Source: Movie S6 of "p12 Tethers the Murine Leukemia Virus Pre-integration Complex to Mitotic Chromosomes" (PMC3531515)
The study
The authors fluorescently label the viral protein p12, a component of the MLV pre-integration complex (PIC), and film PICs in living infected cells to ask what p12 does. Cells are U/R: human U2OS osteosarcoma cells expressing the murine MLV receptor.

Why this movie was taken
PM14 is a lethal five-alanine substitution in p12. LANA31, a 31-residue histone-binding peptide from a herpesvirus protein, was inserted into PM14 or wild-type (wt) p12. Three parts play in succession after title cards, all with unsynchronized cells. A: mitotic cell, PM14/LANA31 GFP virus; B: mitotic cell, wt/LANA31 GFP virus (A and B: green, GFP-p12 marking PICs; red, RFP-histone H2A marking chromosomes; filmed 12 h after infection). C: cells exiting mitosis, co-infected with wt mCherry (red PICs) and wt/LANA31 GFP (green PICs); chromosomes were Hoechst-stained (blue in the paper's figure; not obvious in the last frame). Spinning-disk confocal; 1.2, 1.2 and 0.8 frames per second for A, B, C. The clock appears to be min:s. Scale bar 10 µm. Signals bleach over time.

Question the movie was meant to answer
How do the labelled PICs behave over time, in A and B relative to the chromosomes, and in C do the green and red PICs behave alike or differently?

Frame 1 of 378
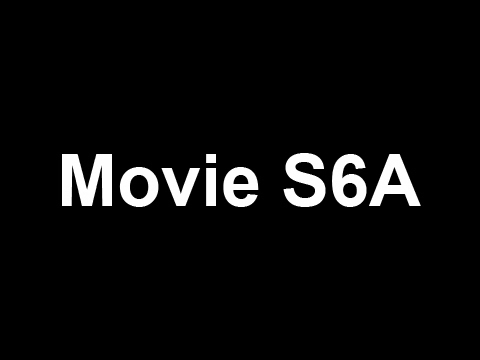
The system is a dividing human U2OS cell, made infectable by the murine receptor, carrying MLV pre-integration complexes: reverse-transcribed viral DNA packaged with integrase, capsid and p12. From other work, MLV cannot cross an intact nuclear envelope, so its PICs wait in the cytoplasm until the envelope breaks down in mitosis. They must then stay with the chromatin, or the re-forming envelope would shut them out of the daughter nuclei before integrase can join viral DNA to the genome. p12 is a candidate for that tether, and the PM14 alanine substitutions, which block infection, may disrupt it.

Part A asks whether a borrowed anchor can do the job. In Kaposi's sarcoma herpesvirus, the LANA peptide docks on the acidic patch formed by H2A and H2B on the nucleosome surface, holding viral episomes to mitotic chromosomes. If it works within PM14 p12, GFP-p12 particles should stay on the RFP-H2A chromosomes and share their slow movements; if not, they should roam the cytoplasm, by diffusion or along microtubules.

The frame holds only the title card for part A, so no cell, chromosome or PIC is visible yet, and the mitotic stage and the particles' behaviour remain unknown.

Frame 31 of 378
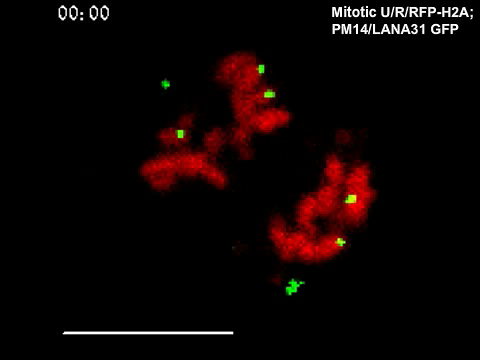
The chromosomes are condensed, and most of the p12-labelled complexes in this optical slice lie on or against them, as expected if LANA31 gives the PM14 mutant a grip on nucleosomes. RFP-H2A marks thick, arm-like chromatin in two masses with a clear gap of about 3 µm between them. This could be anaphase, with sister sets moving apart, or a prometaphase ring of chromosomes around the spindle; one plane cannot decide.

Of seven clear GFP-p12 spots, five touch chromatin: three with one mass, some at its edge, and two with the other. The other two sit about 1.5–2.2 µm from the masses. The larger, irregular one may be several PICs together, or virus still in an endosome or at the cell surface. It also lies about 1 µm from a small, faint RFP-H2A patch, probably a chromosome mostly outside this slice, so it is not cleanly off chromatin.

This is time zero, so it shows position only. Overlap could partly be chance or a particle slightly above or below a chromosome; a real tether should keep these five moving with their chromosomes.

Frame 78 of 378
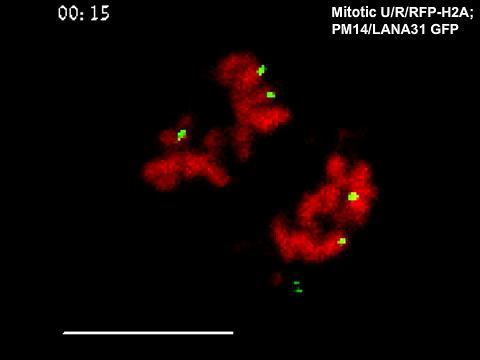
The five PICs on chromatin stay bound for the whole 15 s, as expected if LANA31 anchors the mutant p12 to nucleosomes. Each keeps its place on the same chromosome arm or edge, shifting only about 0.1–0.2 µm, close to the small drift of the RFP-H2A chromatin itself. A particle this size diffusing freely in cytoplasm would probably wander 0.5 µm or more in that time, so chance overlap now looks less likely.

The two complexes away from the chromatin masses lose their signal instead. The smaller dims at once, shifts by roughly 0.3–0.4 µm and is last detected at about 4 s, so it is probably untethered and leaving the focal plane. The larger fades to about a fifth almost in place. The bound PICs stay bright, so bleaching alone does not explain either loss. Because the larger one barely travels, stillness alone does not prove a tether, although it might itself be held by the faint, out-of-focus chromosome beside it.

The chromatin masses do not clearly separate. Mid-anaphase sets often part by a few tenths of a micrometre in this time, which leans weakly toward prometaphase.

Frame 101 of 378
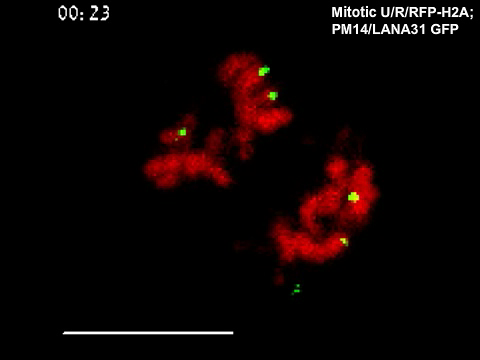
The five chromatin-bound PICs hold on for another 8 s, as a stable LANA31 anchor to nucleosomes would require. None slides along its chromosome arm, detaches or switches to another. Chromatin and PICs shift together by about 0.1 µm in one direction, but this is close to the resolution of the image and may be drift of the whole cell, so it adds little. The stronger evidence is that all five have now kept their sites for 23 s. Individual LANA31 contacts could still be releasing and rebinding, since a PIC probably carries many p12 copies.

The larger complex outside the chromatin masses is still present, flickering faintly at the same spot, probably near the detection limit or slightly out of focus. Its confinement fits virus in an endosome or at the cell surface, or a PIC held by the faint chromosome about 1 µm away that lies mostly out of this slice.

The gap between the chromatin masses stays the same width to within about 0.1 µm, further weakening the case for mid-anaphase.

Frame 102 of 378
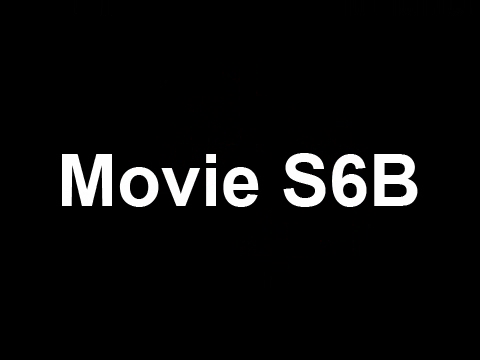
The record of the PM14/LANA31 cell ends here, with its five chromatin-associated PICs still in place at 23 s. That supports a stable hold on mitotic chromosomes. It does not show whether the PICs stay attached through anaphase and nuclear envelope re-formation, or whether integration follows. PM14 without LANA31 has not been shown either, so this part alone cannot prove that the peptide supplies the hold.

Part B moves to another mitotic cell, in which PICs carry LANA31 in otherwise wild-type p12. These PICs should have two possible routes to chromatin: LANA31 on nucleosomes and p12's own activity, which later work identified as nucleosome binding. If they sit on RFP-H2A chromosomes as steadily as the mutant's, LANA31 probably makes up for what PM14 lost, although similar behaviour would not separate the two anchors. Only the title card is visible so far, so nothing is yet known about these PICs.

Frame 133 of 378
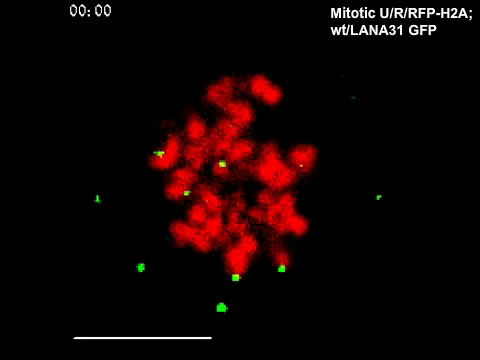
The wt/LANA31 cell has condensed its chromosomes and appears to be in prometaphase: RFP-H2A marks a loose rosette of separate chromosomes, about 12 by 15 µm, with stubby arms pointing outward and no flat metaphase plate. Its nuclear envelope has therefore probably broken down, giving PICs access to chromatin.

Five clear GFP-p12 complexes touch chromosomes. Two sit at the outer tips of arms, another is at the rosette's edge and two lie further in, so the PICs show no obvious preference for one chromosome region. This fits binding to nucleosomes, which line every arm.

Four clear complexes and a fainter one lie about 2–6 µm from chromatin. They may be PICs that have not met a chromosome, or virus in endosomes or at the cell surface, which is not visible here. Chromatin fills much of this slice, so five of nine could partly be chance. As in part A, only holding the same sites over time would indicate a tether.

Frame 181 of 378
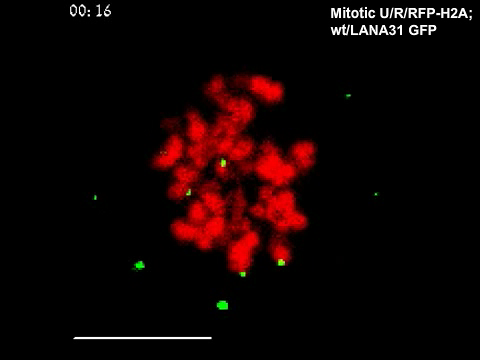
Prometaphase chromosome arms are shifting in this cell, probably under spindle forces, and the wt/LANA31 PICs at their tips go with them, which is better evidence of a tether than staying still. The tip of one arm shifts by about 0.4 µm, partly inward and partly sideways, and its GFP-p12 complex stays at the tip. That complex moves somewhat farther, about 0.6 µm, mostly after 9 s, so it may also slide or be carried round as the arm rotates. A neighbouring arm tip moves about 0.4 µm toward the rosette's middle, starting around 4–8 s, with its PIC still attached. The off-chromatin complexes show only about 0.2–0.3 µm of largely shared drift. Part of the inward motion is therefore whole-cell movement, but drift does not explain all of either path.

Two inner PICs also hold their sites for 16 s. The fifth, at the rosette's edge, fades within 4 s and then flickers near the same chromosome, so it may be slightly out of focus or bleached; release cannot be excluded.

The off-chromatin complexes do not roam either, so they are probably confined elsewhere, perhaps in endosomes or at the cell surface.

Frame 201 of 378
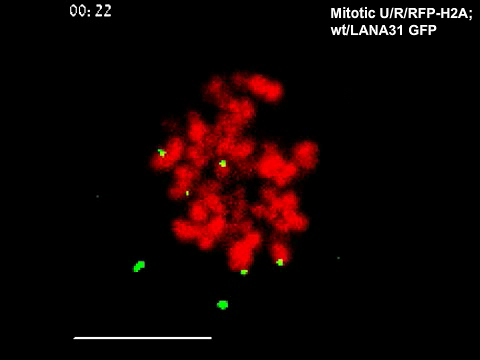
The chromosome-edge PIC that seemed to fade is still there: GFP-p12 flickers at the outer side of the same chromosome and is clear again by 22 s. That argues against the release or bleaching I left open, since bleached GFP would not normally recover. The complex probably rocked slightly out of focus and back with its chromosome, although a second PIC arriving at that spot cannot be excluded.

All five wt/LANA31 PICs therefore still occupy their original chromosome sites, as a stable tether would require. The two at arm tips stay at the tips, but the arms have largely stopped swinging and shift by only about 0.1–0.2 µm, so this interval adds persistence more than co-movement. The inner one that dims does not move away.

The two bright off-chromatin complexes also stay put, and the small ones flicker near the detection limit. No complex is seen reaching or leaving a chromosome. The loose rosette has not tightened into a plate, so the cell remains in probable prometaphase.

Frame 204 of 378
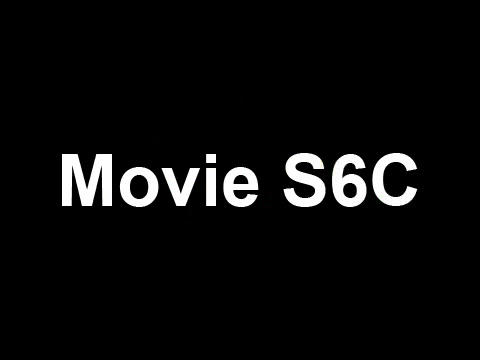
The wt/LANA31 cell's record ends at about 22 s with all five PICs on their chromosomes. The clock then returns to 00:00 for one frame, so the slightly shifted chromosomes and brighter small complexes there are the starting state replayed, not a new response. Set against the last time point, this state confirms that both arm tips moved about half a micrometre with their PICs attached, while the bright off-chromatin complexes shifted only about 0.2 µm. Parts A and B thus look alike: LANA31 probably restores the chromatin hold that PM14 lacks, though the two cells show few PICs.

Part C, still only a title card, asks about release. With both viruses in one cell leaving mitosis, chromatin state, cell-cycle stage and drift are shared. If natural p12 lets go as mitosis ends, wt mCherry PICs should move more freely while LANA31 PICs stay confined; if both remain tethered, they should move alike.

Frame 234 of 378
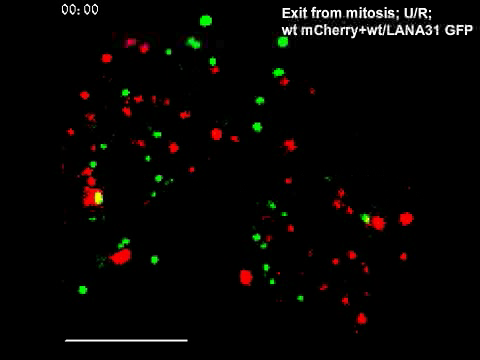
The cell is leaving mitosis with two PIC populations side by side: wt PICs carrying mCherry-p12 and wt/LANA31 PICs carrying GFP-p12. Both spread over two territories, probably the forming daughter cells. The smaller LANA31 PICs in the lower daughter form a loose band about 8 µm long, with a looser group in the other daughter roughly 9 µm away. These could be PICs lining two separated chromatin masses, but no Hoechst signal is visible, so that is a guess. Many wt PICs in the lower daughter lie outside this band, farther from its sister, which hints that they do not share the same sites.

The two labels rarely overlap, as expected of PICs from separate virions. The overlap in one very large spot, and beside another, may be virus gathered in endosomes or aggregates.

This is time zero, so position alone cannot show release. Small particles in the same daughter offer the fairest comparison of movement.

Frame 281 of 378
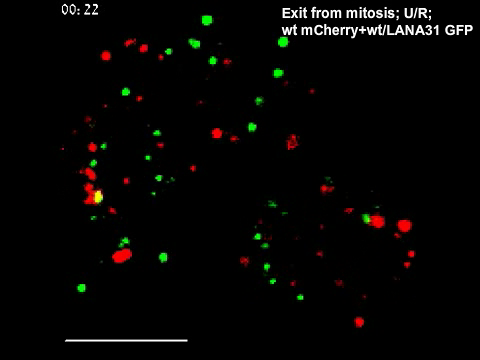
The two PIC populations in this cell behave differently as it leaves mitosis: the small wt PICs are mobile, while most LANA31 PICs stay anchored. In the lower daughter, the LANA31 band keeps its arrangement for 22 s, each GFP-p12 complex shifting by about 0.1 µm or less. Around it, about four in five small mCherry-p12 complexes are no longer within 0.25 µm of their place by the next time point, some 1.2 s later, against about one in ten small LANA31 complexes. That is too fast to follow them individually, so I cannot separate diffusion from microtubule transport. A wt PIC overlaps a LANA31 PIC at 9–10 s, and one does again at 19 s, without staying.

Because both share one daughter, cell drift cannot explain the difference. Natural p12 has probably let go of chromatin while LANA31 keeps its hold, though release itself is not seen and the chromatin is unmarked.

The split is not absolute. Several large wt complexes barely move and may be in endosomes, while two bright LANA31 complexes outside the band shift by about 0.5–0.7 µm. One large wt complex glides along the outer side of the band, nearly 2 µm one way by 10 s and then back past its start, at about 0.2 µm/s. This to-and-fro could be transport of an endosome or aggregate rather than a freed PIC.

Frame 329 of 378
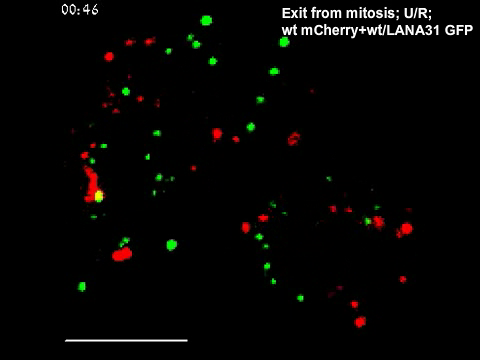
The split between the two PIC populations holds, so it looks like a sustained state as the cell leaves mitosis rather than a passing one. In the lower daughter, all seven LANA31 PICs of the band keep their sites to about 0.1 µm over these 24 s, as expected if the peptide still grips nucleosomes. The small wt PICs beside them form a new pattern at nearly every time point, about 1.2 s apart. A few come close to the band but none is seen joining it and staying, so wt PICs show no sign of being recaptured there.

The large wt complex on the outer side of the band keeps gliding the same way. It dims out of view for a few seconds around 33 s, reappears farther along and by 46 s has moved about 2.8 µm in all, ending 1.2 µm or so from a LANA31 PIC. Its path follows the band without entering it, so it is probably cargo or an aggregate moving beside the LANA31-held structure.

One large LANA31 complex outside the band, in the other daughter, creeps by about 1.3 µm while its neighbours stay put, so cell drift is not the cause. At about 0.05 µm/s it is slow for motor transport, and it may be virus in an endosome or at the cell surface. Other large wt clusters mostly hold their places, so small complexes remain the better comparison.

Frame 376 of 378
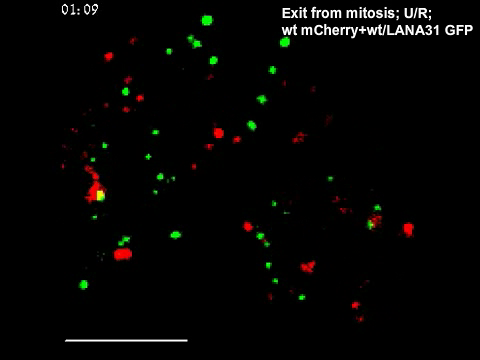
The split between the two PIC populations lasts through 69 s, with LANA31 PICs held and most small wt PICs mobile. All seven LANA31 PICs of the lower daughter's band keep their spacing. They shift together by roughly 0.1 µm while LANA31 PICs in the sister do not, so this daughter, or the structure that holds the band, has probably moved slightly. mCherry-p12 complexes come and go in the space beside the band, which was nearly empty at 46 s, held several by 54 s and changes at every step. Some are bright, so mobility is not limited to faint wt complexes.

A small wt PIC overlaps the LANA31 PIC at the band's end at 56–57 s and none remains there by 65 s, so no lasting capture follows. The large wt complex that had glided along the outside of the band has stopped. It stays about 1.2 µm from the nearest LANA31 PIC to the end without touching it, so it is parked beside the band rather than bound to the same site. The slow LANA31 complex in the other daughter creeps another 0.8–1 µm, while several other large wt clusters stay put or dim, probably partly from bleaching.

Natural p12 has probably released chromatin that LANA31 still grips, but with chromatin unmarked and the wt PICs' earlier binding unseen, this cell shows the difference in mobility, not the release.

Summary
MLV PICs reach chromatin when the nuclear envelope breaks down in mitosis, then need an anchor to stay with it. LANA31, which from other work binds the H2A–H2B acidic patch (PMC6021111), appears to supply one. In A, five PM14/LANA31 PICs keep their sites on condensed RFP-H2A chromosomes from 0 to 23 s. In B, probably prometaphase, five wt/LANA31 PICs stay with their chromosomes for about 22 s, although some flicker. By 16 s, two chromosome arm tips have moved about 0.4 µm, partly by whole-cell drift, with PICs still at their tips, better evidence of a tether than stillness.

In C, the cell is leaving mitosis. From 0 to 69 s, seven wt/LANA31 PICs form a band in one daughter and hold their arrangement to about 0.1 µm, while most small wt mCherry PICs around them change place within about 1.2 s. Natural p12 has probably released chromatin by then, while LANA31 still grips. Some complexes of both kinds barely move away from the chromatin masses or the band, perhaps in endosomes, at the cell surface or on chromosomes out of focus.

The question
In A and B, most chromatin-associated PICs stay at their sites on the chromosomes (frames 31–101 and 133–202), and in B two follow moving arms (frames 133–181). In C, the populations differ: most LANA31 PICs stay put while most small wt PICs move (frames 234–376). At the next time point, only about a quarter of small wt complexes in the lower daughter lie within 0.25 µm of a previous one, against more than nine in ten small LANA31 complexes. Several large wt clusters are also still, and one glides beside the band before stopping.

The movie answers the behavioural question clearly for A and C, and well for B, but only partly explains it. It has no PM14 without LANA31, no visible Hoechst signal in C and no wt PICs filmed before release. The study's other movies help: PM14 PICs without LANA31 mostly roam off mitotic chromosomes (Movie S5), and wt PICs sit on mitotic chromosomes but many move within the nuclei after exit (Movie S4). Rescue by LANA31 and release by natural p12 are thus well supported, but in this movie each still rests on one cell per part.

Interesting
1. Many tethered PICs sit at chromosome edges or arm tips (A, B). Compact chromatin may exclude so large a particle from its interior. Confidence is low, with ten PICs in single planes. Three-dimensional imaging against randomised positions would test it, ideally with a Ki-67 marker for the chromosome surface layer (PMC4032110).

2. Small wt PICs pass or overlap LANA31 PICs in C without staying (9–10, 19 and 56–57 s). Natural p12 may have lost its hold through dephosphorylation or chromatin decondensation, both proposed in later work (PMC6021111), or the PICs may lie at another depth. Confidence is moderate that no lasting capture occurs, low on the cause. Tracking with marked chromatin and phosphatase inhibition or phospho-site mutants would help.

3. Two large complexes in C travel by themselves. A LANA31 complex in the other daughter creeps about 2.7 µm in 69 s, some 0.04 µm/s, while its neighbours stay. A wt complex glides along the outer side of the LANA31 band, nearly 2 µm one way by 10 s, then about 5 µm back by 46 s, and stops. Both may be virus in endosomes or, for the slow one, at the cell surface. The movements are clear, their causes unknown. Endosome and membrane markers, plus nocodazole, would distinguish these.

